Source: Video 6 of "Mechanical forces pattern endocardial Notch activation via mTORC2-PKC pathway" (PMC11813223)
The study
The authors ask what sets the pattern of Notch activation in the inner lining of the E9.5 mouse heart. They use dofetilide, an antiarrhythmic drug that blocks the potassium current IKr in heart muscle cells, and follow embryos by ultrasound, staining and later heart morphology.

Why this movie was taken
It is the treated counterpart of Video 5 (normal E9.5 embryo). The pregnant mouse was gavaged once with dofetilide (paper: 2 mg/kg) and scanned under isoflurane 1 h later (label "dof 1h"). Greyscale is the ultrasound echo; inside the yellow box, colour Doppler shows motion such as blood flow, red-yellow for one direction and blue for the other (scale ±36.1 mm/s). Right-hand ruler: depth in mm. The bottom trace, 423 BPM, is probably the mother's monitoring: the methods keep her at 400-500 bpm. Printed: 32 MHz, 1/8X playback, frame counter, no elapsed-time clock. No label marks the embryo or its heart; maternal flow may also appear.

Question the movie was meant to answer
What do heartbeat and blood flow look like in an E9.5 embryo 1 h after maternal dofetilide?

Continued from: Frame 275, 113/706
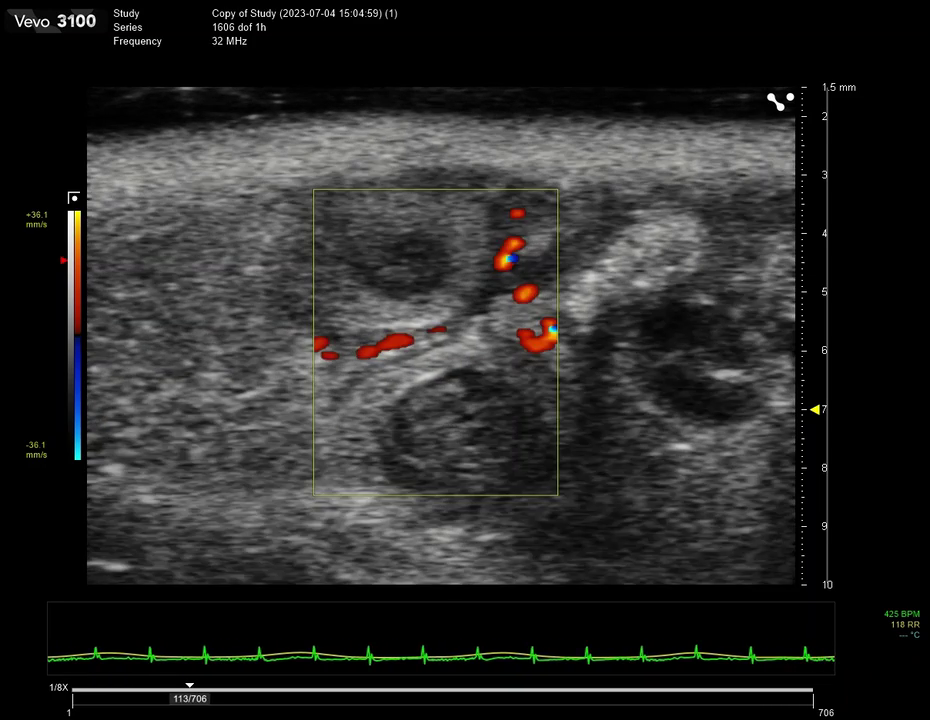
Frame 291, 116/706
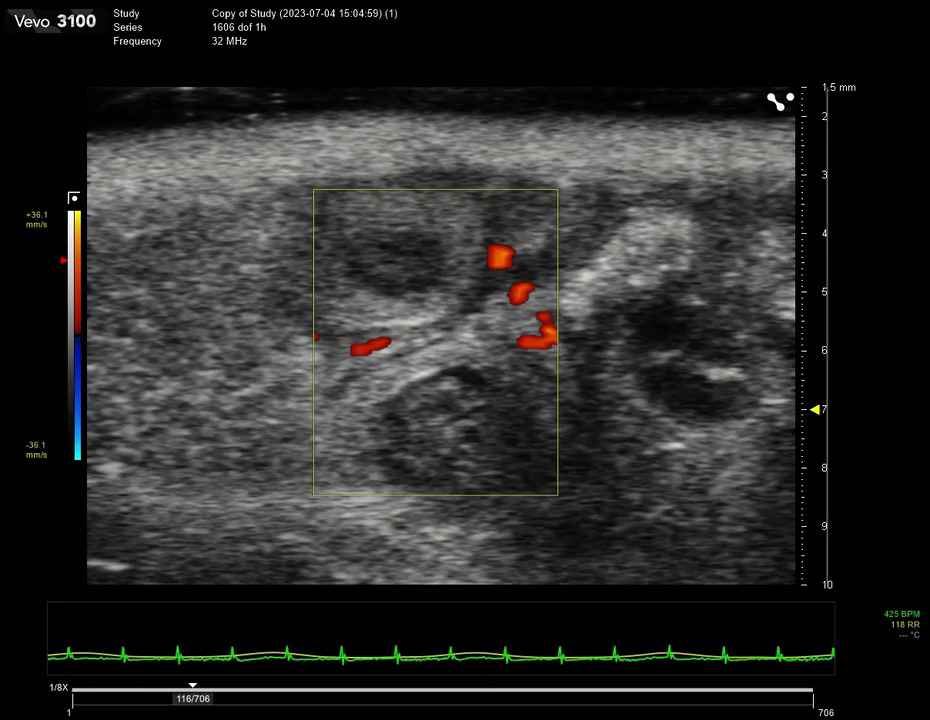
Blood in the maternal uterine or decidual vessels falls to its end-diastolic flow just as the mother's next R spike arrives; these 70 ms run from about 75 ms after one spike to the next. In the uppermost vessel the wrapped core lingers, then disappears by the end, leaving moderate flow toward the probe. The deeper cluster loses its wrap first, and the highest small signal drops out.

All three main vessels and the elongated one still carry forward flow just before the next pulse. In other work, pregnancy dilates uterine arteries and lowers downstream resistance, so blood keeps moving between beats. That probably applies here, and suggests maternal supply persists 1 h after dofetilide.

The elongated vessel shortens throughout and is shortest at the spike, as around most earlier spikes, which strengthens its tie to the mother's beat. The tissues shift together as her breath rises, which may contribute.

Neither sampled conceptus shows its own flow or rhythmic wall beat over about 1.2 s, still uninterpretable without an identified heart.

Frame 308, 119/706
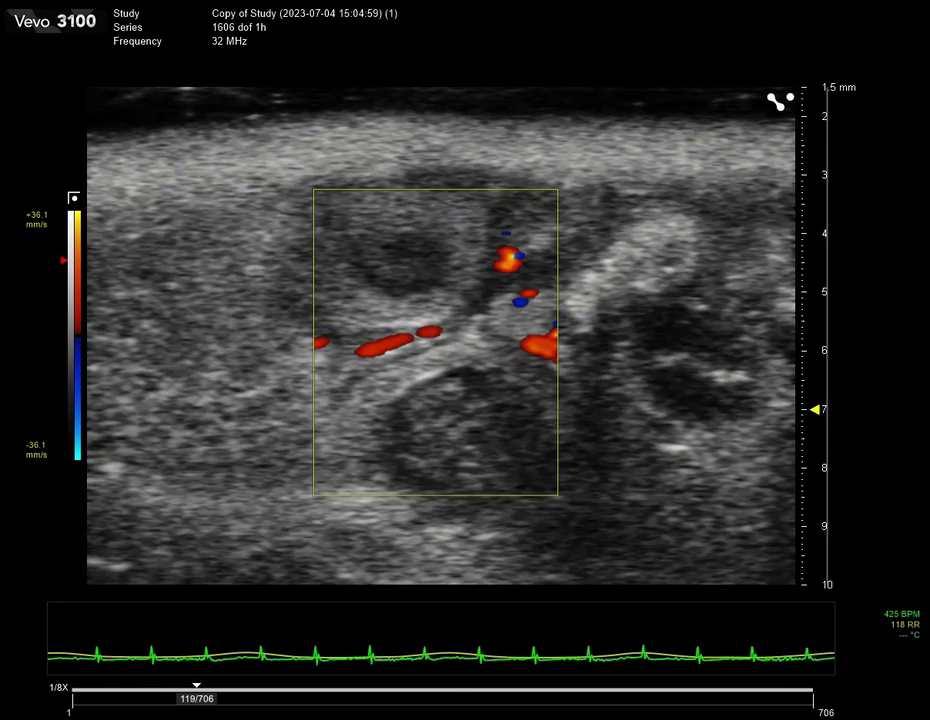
The mother's next heartbeat sends a fast, brief pulse through the uterine or decidual vessels; by the ECG, this interval covers the first 70 ms after her R spike. Blood in the uppermost vessel wraps the velocity scale within about 25 ms, is mixed by about 45 ms and is mostly back within scale by 70 ms. The deeper cluster wraps and recovers alongside it, and the highest small signals flare, then nearly vanish.

The elongated vessel is still short at the early peak, then lengthens steadily and gains side segments as the others slow. This supports late filling, although her breath is nearing its peak and may shift the slice.

The next vessel shrinks to two weak, separate patches of opposite direction. Their slow velocities do not look like wrapping, so I probably attributed too much of its signal to that; a bend or neighbouring vein could also explain it.

Neither sampled conceptus shows its own flow or rhythmic wall beat over about 1.3 s, and still no embryonic heart is identified.

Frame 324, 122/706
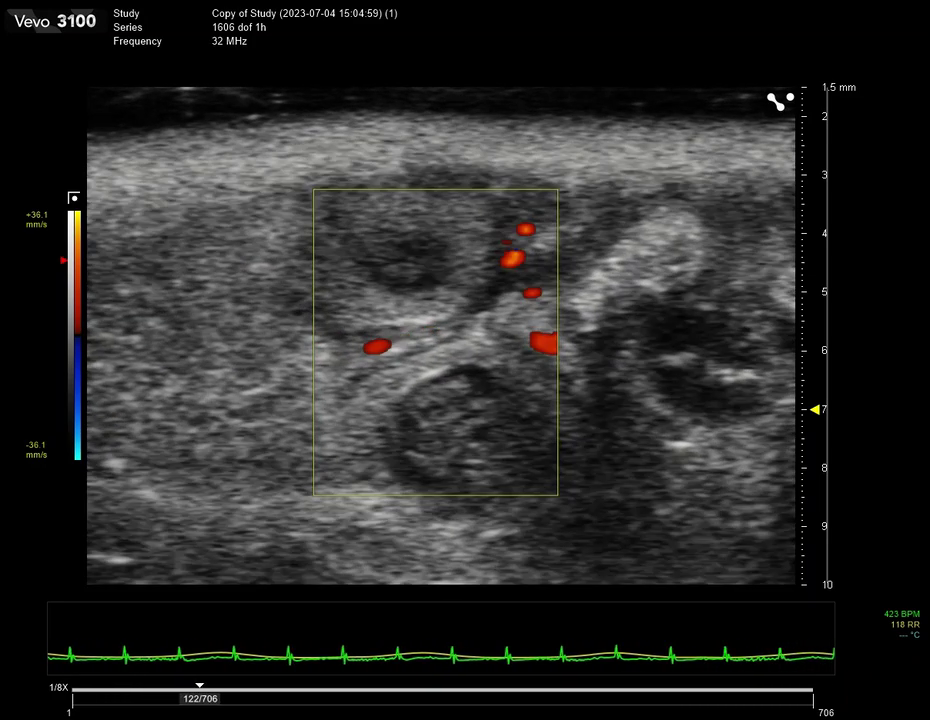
The mother's heart is finishing diastole, and blood in the uterine or decidual vessels runs down to end-diastolic flow; by the ECG, these 70 ms run from about 70 ms after one R spike to the next. Flow in the uppermost vessel loses its last wrapped flecks within about 50 ms, leaving a smaller, moderate flow toward the probe. The deeper cluster also comes fully within scale. Both still carry blood as the next spike arrives, repeating the persistent diastolic supply seen one beat earlier.

The elongated vessel shortens throughout and is again shortest at the spike. The next vessel's opposite-direction patch outlasts its neighbour, then disappears as forward flow returns, making the steady neighbouring vein I suggested less likely; near-threshold flow could explain this.

The lower conceptus gains a clearer dark rim around its brighter contents as the mother's breath passes its peak, probably a shifted slice rather than contraction. Neither sampled conceptus shows its own flow or rhythmic wall beat over about 1.4 s, still inconclusive without an identified heart.

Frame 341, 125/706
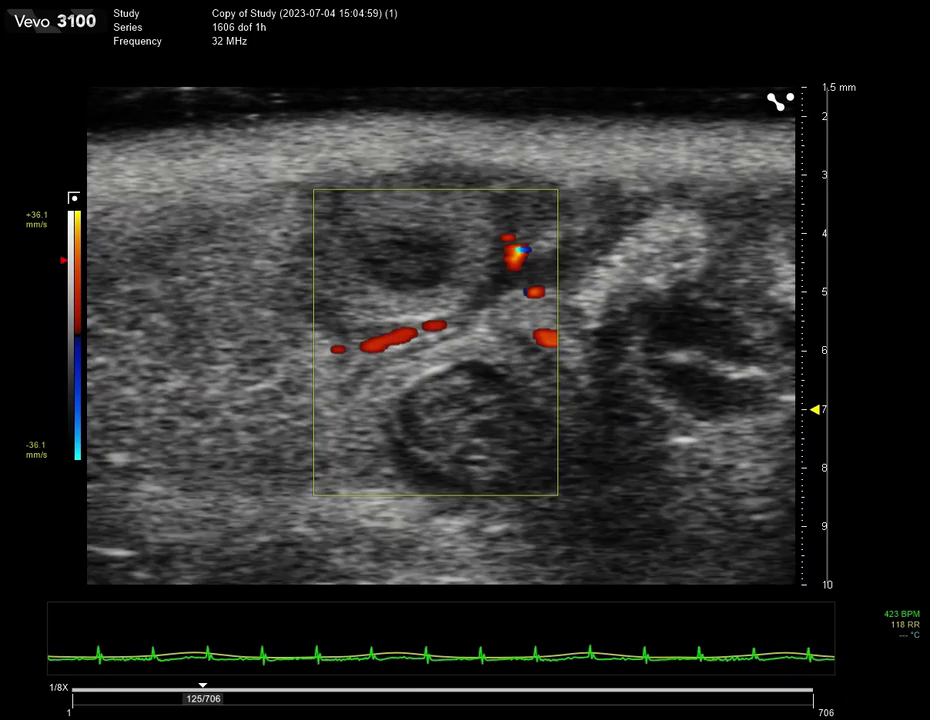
The mother's next heartbeat pushes blood through the uterine or decidual vessels, but the pulse builds later than last time. By the ECG, these 70 ms begin at her R spike. In the uppermost vessel, flow first breaks into slow patches of both directions, is fast by about 45 ms, and still shows touching scale extremes at the end. One beat earlier it had wrapped within 25 ms, so that timing is not fixed. The tissues creep about 0.06 mm toward the probe while her breath falls, whereas after earlier breaths they sank back. A slice sliding for another reason, such as probe or abdominal movement, may be hiding the upstroke.

The next vessel briefly swells at about 45 ms, its scale extremes now touching, so near-threshold flow alone no longer explains its opposite-direction patch. The deeper cluster brightens first, without wrapping, while the elongated vessel lengthens throughout, again filling late.

Neither sampled conceptus shows its own flow or rhythmic wall beat over about 1.4 s, still inconclusive without an identified heart.

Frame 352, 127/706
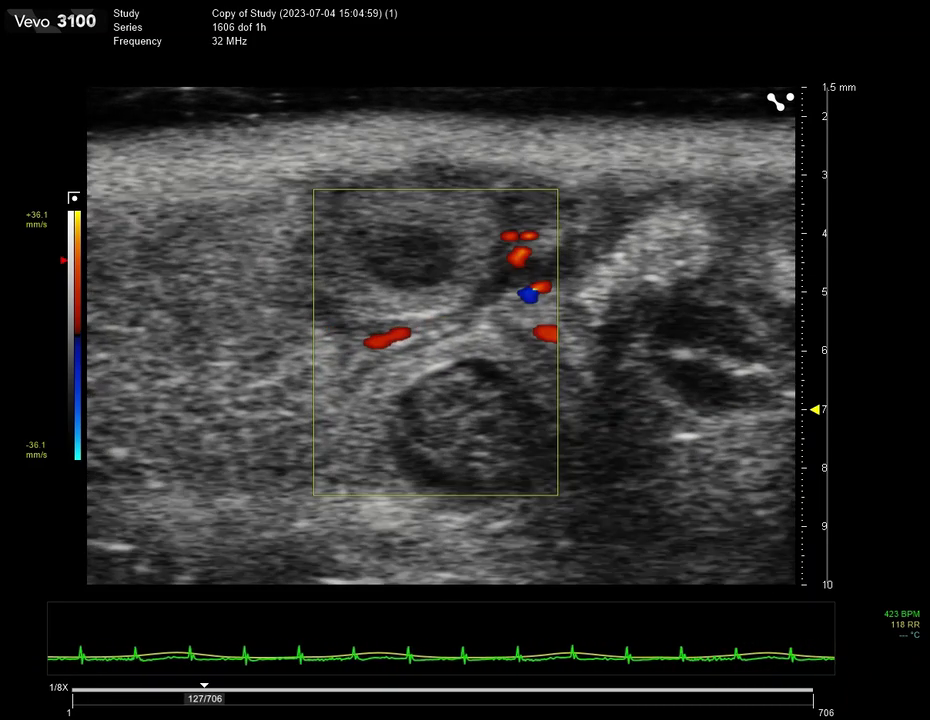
The mother's heart is in diastole, and blood in the uterine or decidual vessels slows toward its end-diastolic flow; by the ECG, these roughly 47 ms run from about 67 to 114 ms after her R spike. In the uppermost vessel, flow is mostly back within the velocity scale about 25 ms in, and only moderate flow toward the probe remains by the end. The pulse that seemed to start late therefore ends no later than earlier ones, which fits a partly hidden upstroke better than delayed arterial delivery.

The elongated vessel loses its side segments and shortens, as in the two previous diastoles, while the deeper cluster keeps flowing within scale. The next vessel's opposite-direction patch vanishes, then returns larger beside forward flow. Its repeated appearance in this part of the beat makes a bend or an intermittently detected neighbouring vein plausible again.

Neither sampled conceptus shows its own flow or rhythmic wall beat over about 1.5 s, still inconclusive without an identified heart.

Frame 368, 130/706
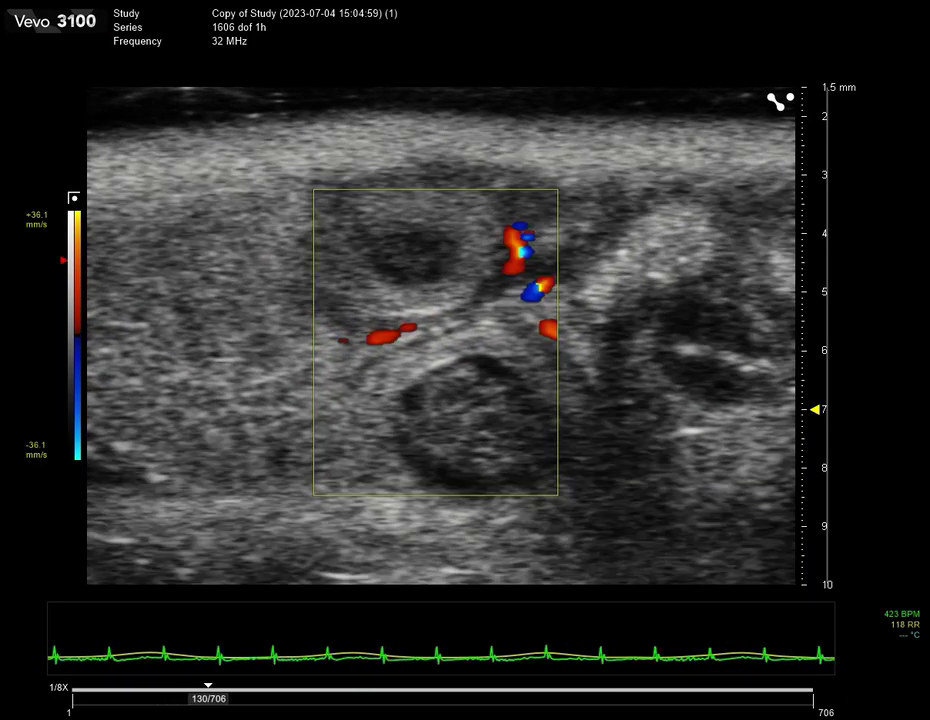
The mother's heart finishes diastole and drives its next pulse through the uterine or decidual vessels; by the ECG, these 70 ms run from about 114 ms after one R spike to 40 ms after the next. In the uppermost vessel, moderate flow toward the probe lengthens around the spike, then wraps the velocity scale by about 40 ms. The upstroke is clearer than one beat earlier. The tissues keep sliding toward the probe at about 1 mm/s although her breath rests at its trough, so breathing is not what moves this slice.

In the next vessel, forward and opposite flow lie side by side throughout and strengthen together after the spike, until the scale's extremes touch where they meet. That shared pulse favours an artery over a vein, but part of the opposite signal may be fast flow wrapping, so a bend is only one reading. The deeper cluster stays within scale.

The elongated vessel is shortest just before the spike and has only begun to refill by 15-40 ms after it, again as in an artery filling slightly late.

Neither sampled conceptus shows its own flow or rhythmic wall beat over about 1.5 s, still inconclusive without an identified heart.

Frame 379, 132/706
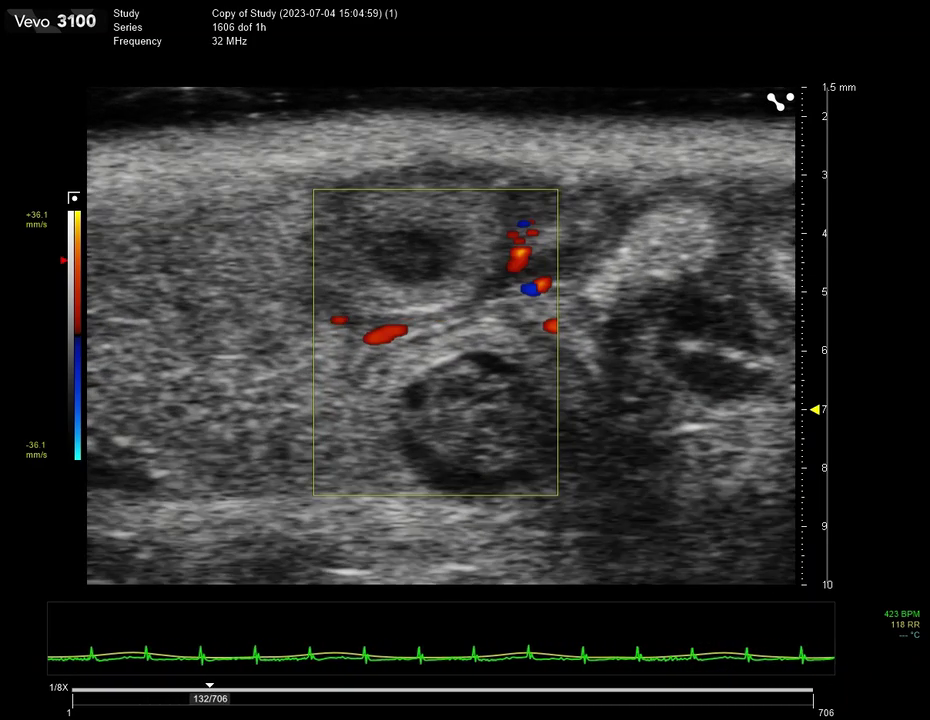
The mother's systolic pulse is passing, and blood in the uterine or decidual vessels is slowing; by the ECG, these roughly 47 ms run from about 40 to 86 ms after her R spike. In the uppermost vessel, flow still wraps the velocity scale about 63 ms after the spike. By the end it is within scale toward the probe, and its upper part has broken into small, slow patches.

In the next vessel, the touching extremes disappear, leaving forward and opposite flow side by side, both slower. With wrapping gone, these look like genuinely opposed directions. Having strengthened together and now slowed together, they favour one bending artery, though a paired artery could do the same. The deeper cluster shrinks without wrapping.

The elongated vessel is longest, with segments at both ends, at about 63 ms, then starts to shorten. Its peak again follows the uppermost vessel's upstroke, supporting a slightly delayed artery.

Neither sampled conceptus shows its own flow or rhythmic wall beat over about 1.6 s, still inconclusive without an identified heart.

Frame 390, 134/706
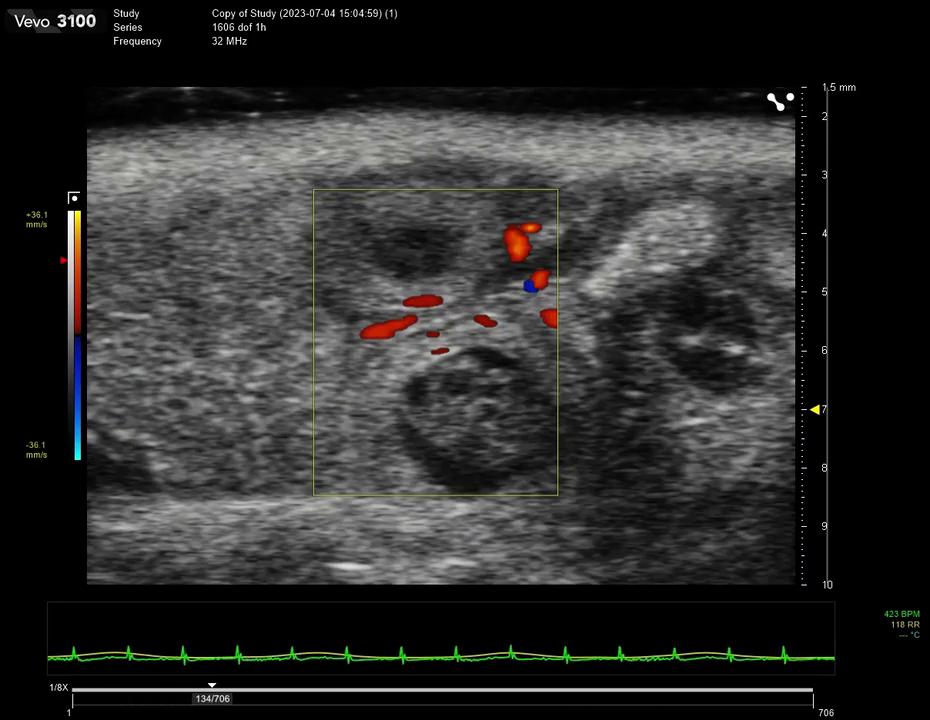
The mother's heart is at end-diastole, but blood is still moving in the uterine or decidual vessels; by the ECG, these roughly 47 ms run from about 86 to 130 ms after her R spike. The uppermost vessel's scattered slow patches merge into one forked flow toward the probe, then a smaller, unwrapped stream, so its fragmentation last time was not flow failing.

Several slow signals toward the probe appear in the bright tissue between the conceptuses. That tissue is itself moving toward the probe, quickening from about 1 to 2 mm/s, close to the 2-4 mm/s most of these signals read. Tissue movement is therefore the likelier source, rather than a new pulse or new vessels. Her breath still rests at its trough, so breathing does not drive it; probe or abdominal movement might. The same slide could explain why the next vessel's opposite-direction patch shrinks. The elongated vessel stays long instead of shortening before the R spike as in most earlier beats, perhaps because the slice now cuts it differently.

Neither sampled conceptus shows its own flow or rhythmic wall beat over about 1.6 s, still inconclusive without an identified heart.

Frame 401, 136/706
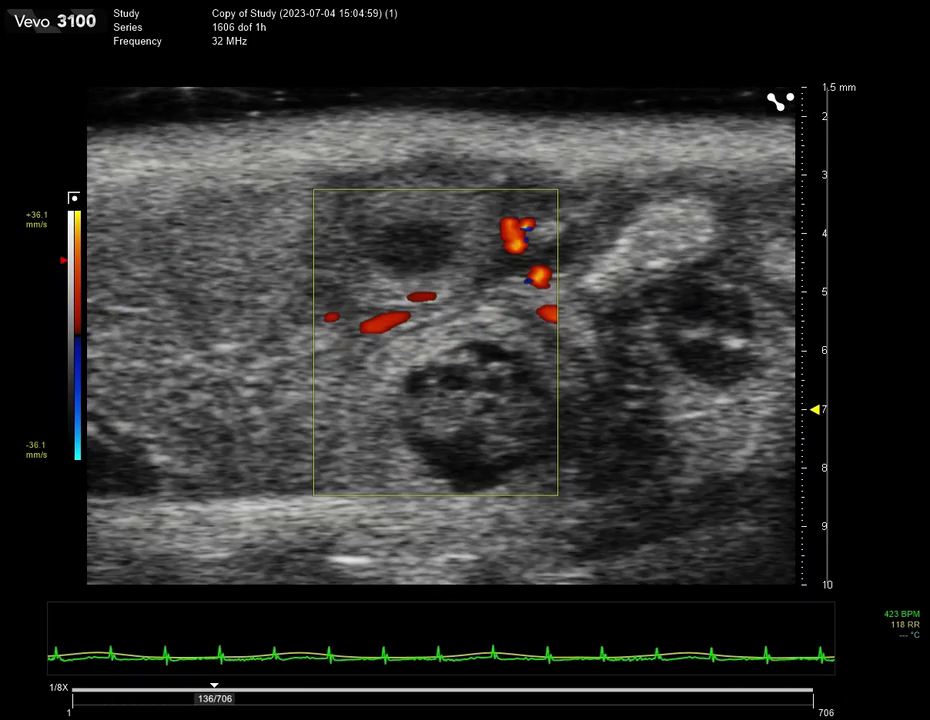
The mother's next heartbeat accelerates blood in the uterine or decidual vessels. By the ECG, these roughly 47 ms run from about 130 ms after one R spike to 40 ms after the next. Flow in the uppermost vessel is faster by the end, with scale extremes touching only at its edge, so this upstroke is weaker than one beat ago.

The next vessel's forward flow quickens while its opposite-direction patch shrinks. That weakens my bending-artery reading, though the sliding tissue may be carrying one limb out of the slice.

The slow signals between the conceptuses multiply just after the spike, as the tissue reaches its fastest slide, about 2 mm/s toward the probe, then mostly vanish as it eases slightly. Most read about 2 mm/s themselves, so tissue motion near the detection threshold explains them best, though small vessels cannot be excluded. The lower conceptus's upper dark spaces become more distinct during the same shift, more likely a new slice than a contraction.

Neither sampled conceptus shows its own flow or rhythmic wall beat over about 1.7 s, still inconclusive without an identified heart.

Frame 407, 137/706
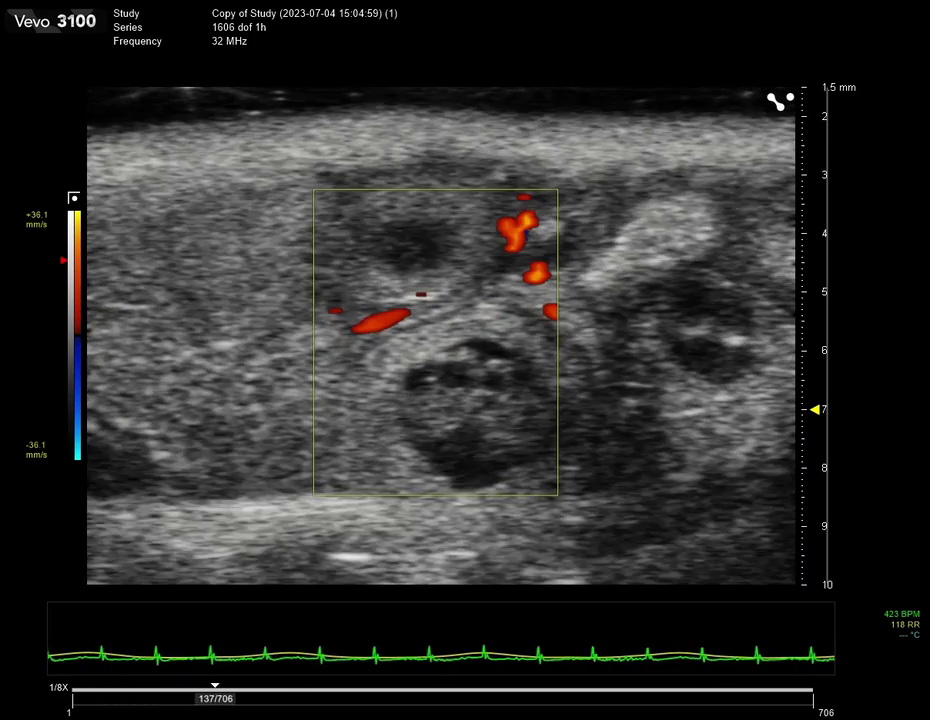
The mother's systolic pulse is passing without the strong velocity peak seen one beat earlier. By the ECG, this single step of roughly 23 ms runs from about 40 to 62 ms after her R spike. Flow in the uppermost vessel becomes a forked stream toward the probe with only a wrapped fleck left at its edge, whereas at the same phase last beat it still wrapped clearly. The tissues are still sliding toward the probe at about 2 mm/s, now some 0.5 mm above where they began, about ten times what earlier breaths moved them. A changed slice or beam angle therefore explains this more easily than a weaker heartbeat.

The next vessel keeps fast forward flow but loses its opposite-direction patch, so the two no longer change together; one bending artery remains possible only if one limb has left the slice. The elongated vessel's main segment lengthens, again supporting a peak near 60 ms, while the slow signals around it fade further.

The lower conceptus's dark upper spaces sharpen with the tissue shift. Neither sampled conceptus shows its own flow or rhythmic wall beat over about 1.7 s, still inconclusive without an identified heart.

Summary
A beating E9.5 heart drives blood over its endocardium. In other work, dofetilide slows the embryonic rat heart but not the adult's [PMC5835481]. This file (frames 63-137 of the 706-frame recording, about 1.7 s and 12 maternal beats) mainly shows the mother's circulation. Her heart stays regular at about 423 BPM 1 h after the drug. Blood in the uppermost vessel beside the upper conceptus is fastest about 20-70 ms after her R spike, often beyond the Doppler scale (87), then slows in diastole (127). The deeper cluster follows the same rhythm, the next vessel only weakly. The elongated vessel between conceptuses keeps one direction and is among the most regular: shortest around the R spike and longest some 45-70 ms after it. All fit uterine or decidual arteries. Breathing moves the tissue about 0.05 mm. From about 120, however, the tissue slides 0.5 mm toward the probe regardless of breath, so by 137 the slice has changed and the lower conceptus shows dark internal spaces. Neither sampled conceptus showed its own flow or rhythmic wall beat.

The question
The file does not show an embryonic heart, so it gives no embryonic rate or rhythm. Pulses such as 87, 113 and 127 follow the mother's ECG and are not embryonic. The comparison is still informative. At the same velocity scale, the untreated Video 5 embryo fills its cavity with flow about every 0.77 s and is never silent for more than about 0.1 s. The beating embryo in Video 7 pulses about every 0.64 s, while its neighbour, apparently the non-beating mutant, stays silent. Here both sampled conceptuses stay silent for 1.7 s, over two such cycles. That is what a stopped or very weak heartbeat would look like, but a plane missing the heart would look the same; the third conceptus was never Doppler-sampled. Frames 138-706 are not in the file.

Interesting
1. Maternal arteries still carry blood just before the next R spike (116, 122). Low resistance in the pregnant uterine bed could explain this and buffer embryonic oxygen supply. Persistence is fairly sure; a lack of drug effect is not. Pulsed Doppler before and after dofetilide or vehicle would test it.

2. Forward and opposite flow lie side by side in one vessel (127-134), but the opposite patch is gone by 137. Their scale extremes touch in some frames, so part may be fast flow wrapping; when both slow (132), they look truly opposed. One bending decidual artery, its limb leaving the slice, could explain this; a paired artery or vein remains possible. Confidence is low. Three-dimensional Doppler or vascular casting would distinguish them.

3. Dark spaces appear inside the lower conceptus by 137, as the tissue slides independently of breathing. They may be fluid around the embryo, such as amniotic or exocoelomic space, but could include embryonic chambers. That the slice changed is fairly sure; their identity is not. Holding the probe there with high-frame-rate M-mode, then histology, would test whether a heart lies there and whether it beats.

